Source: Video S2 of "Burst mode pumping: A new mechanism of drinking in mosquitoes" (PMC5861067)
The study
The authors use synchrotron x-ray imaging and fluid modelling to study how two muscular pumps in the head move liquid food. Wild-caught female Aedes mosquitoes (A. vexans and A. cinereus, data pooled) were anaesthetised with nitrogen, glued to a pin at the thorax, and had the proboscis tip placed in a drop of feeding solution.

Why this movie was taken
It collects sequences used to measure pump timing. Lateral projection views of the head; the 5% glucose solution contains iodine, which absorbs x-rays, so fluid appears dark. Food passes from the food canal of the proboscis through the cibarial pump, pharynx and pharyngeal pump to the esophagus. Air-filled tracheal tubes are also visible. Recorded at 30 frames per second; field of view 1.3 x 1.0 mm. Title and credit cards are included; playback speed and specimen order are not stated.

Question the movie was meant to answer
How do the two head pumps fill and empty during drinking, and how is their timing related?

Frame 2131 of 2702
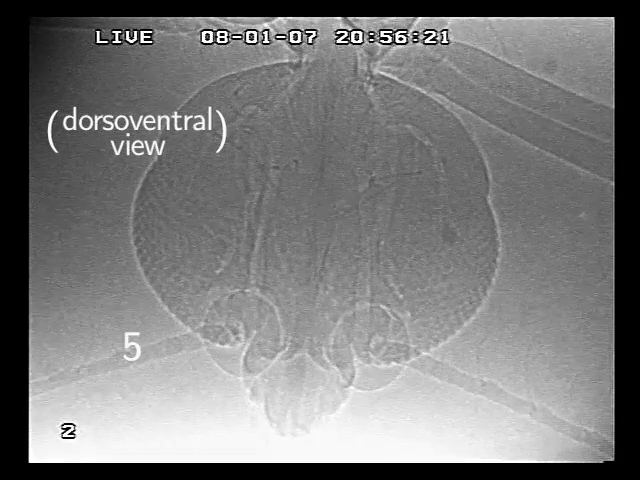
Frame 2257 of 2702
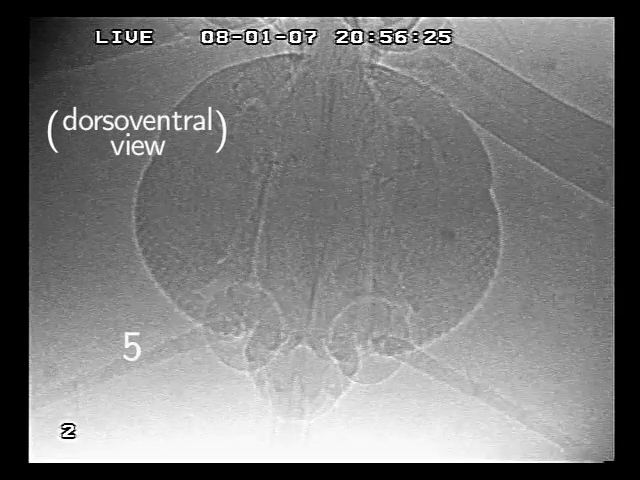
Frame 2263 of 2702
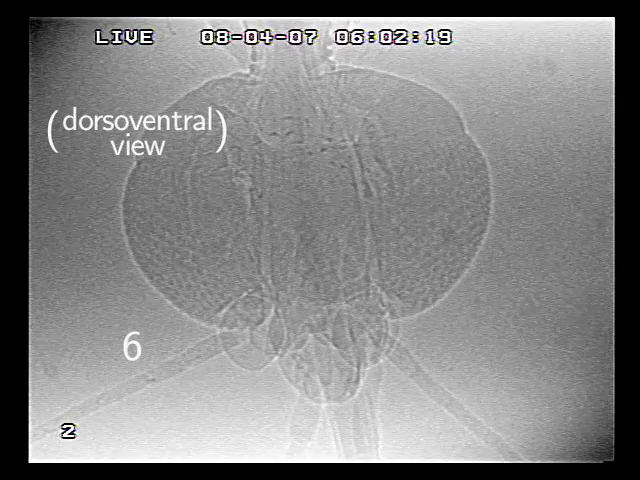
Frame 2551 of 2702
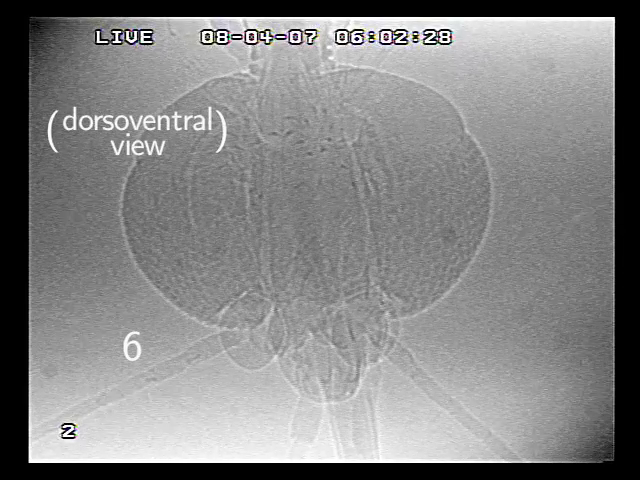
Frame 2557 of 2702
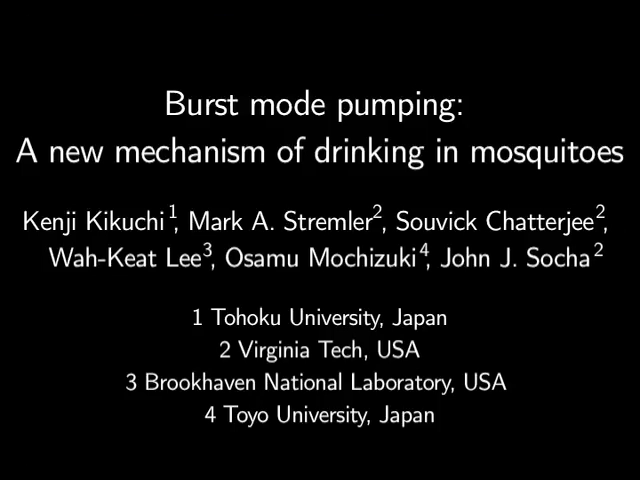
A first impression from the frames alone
The last cibarial load clears without a visible pharyngeal filling. At about frame 2186 the cibarial pump, which had stayed rather full, clears within about a sixth of a second while the pharyngeal pump, last filled less than a second earlier, stays pale. In normal strokes of this female, cibarial clearing coincides with pharyngeal darkening. The liquid may have passed through a passive pharynx, been replaced by air after loss of the drop, or (a guess) gone back down the food canal. Return of liquid to the proboscis would matter for how mosquitoes contaminate what they feed on. A very brief pharyngeal stroke between sampled views is the main alternative.

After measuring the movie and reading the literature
Missing last swallow is probably a frame-sampling gap
When this mosquito stops drinking its first head pump empties and the second pump is not seen to fill, but the second pump fills so briefly that the available frames miss many fillings: in 8 of 10 earlier strokes that looked the same, frames from another movie showed the filling in the gap.

What cannot be tested comes first: the four frames between samples 2181 and 2186 were not supplied, and the other movie of this female (Video S1) ends at main frame 1987. The conclusion about this single event is therefore an inference.

Mosquitoes drink with two pumps in series. The cibarial pump loads and ejects while the pharyngeal pump fills, which then passes the liquid to the gut. The first reader saw the fifth female's cibarial pump empty near frame 2186 without a pharyngeal filling, and suggested passive passage, air or return of liquid.

The emptying is real. The cibarial region brightened by 6.3 grey levels, the largest of 33 clearances, in the shape of an ordinary emptying, with a head shift of only 0.15 px. A nearby clypeus control also rose by 2.0, so part may be shared brightness. The pharynx was last seen filled at 2161 and is pale in every later sample: 0.3 at 2181, -0.0 at 2186, 0.9 at 2191.

The claimed contrast with normal strokes fails. At about 6 Hz, 14 of 32 earlier clearances also show no pharyngeal filling nearby. At full rate, 8 of 8 strokes of the same female filled the pharynx, for 27-80 ms at half depth. With the end levels seen in the event, 7 of these 8 could hide in one sampling gap, or 4 of 8 when a rise of at least 4 is required.

Interleaved S1 frames tested this for the earlier period. Filling appeared in the gap in 8 of 10 skipped-looking clearances, against 0 of 6 unchanged gaps and 0 of 19 gaps in which the cibarium was filling. Frame 1966, with a 6.0-level jump, hides a filling at 1963.

Some measurements go the other way. Two of the ten clearances showed no filling in their one interleaved frame, and four later ones could not be tested. With stricter end levels few or no strokes can hide: 2 of 8 at 0.3 and 0 of 8 at 0.9, though the event itself ended near 0.0. The cibarium also brightened further, to about 5 by 2196, before the clear pose change at 2201; I cannot say whether this is fuller emptying, slight motion or air.

The best reading, at about 80%, is an ordinary last stroke hidden by sparse frames. Passive passage, return of liquid and air are not excluded. The paper reports the normal phase order (Figs 1, 3) and models a 9% backflow (Fig 4); a 2015 study of Aedes togoi describes the same order. Nothing new is established.

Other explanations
1) Small filling or passive passage through the pharynx (about 10%). For: pharynx pale in all sampled frames. Against: 8 of 8 full-rate strokes used the pharynx. Not excluded. 2) Return down the food canal (about 5%). For: no direct evidence; the model predicts small backflow each cycle (Q1 dips below zero in Fig 4a). Against: no darkening in the canal-end ROI at 2186-2206, a weak test as the proboscis is out of view. 3) Air after loss of the drop (about 5%). For: cibarium brightens past its usual emptied level, to about 5 by 2196 before the obvious pose change. Against: first cleared sample is at the usual level, and no bright-edged air column like that of Fig 5 was noticed in the crops. 4) Pure head-motion artefact for 2181-2186: disfavoured by small shift and pump-shaped difference; affects brightness from 2201.

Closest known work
PMC5861067 (source, opened): same phase order, cibarium ejects while pharynx expands; small modelled backflow; does not single out the last stroke. PMC4604556 (opened, passages): x-ray of Aedes togoi and Anopheles sinensis, same phase shift, valve said to prevent backflow between pumps; no skipped pharyngeal filling in the passages read. PMC8939801 (not opened, search summary): bidirectional cibarial flow simulated in a sharpshooter. Left as new: nothing established.

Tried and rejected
Whole-image PCA dominated by flicker and head motion, replaced by registered, background-corrected ROIs. A registration script failed. Sequence 6 showed only faint strokes at this sampling, no rate taken. My first control comparison used unequal windows; repeated with equal gap windows, result unchanged at 8 of 10 against 0 of 6. The simulated 47 of 82 reuses the same 8 strokes at overlapping phases, so it is not 82 independent events. Other three movies viewed only as frame sheets; this female's timestamp was not among the frames shown.

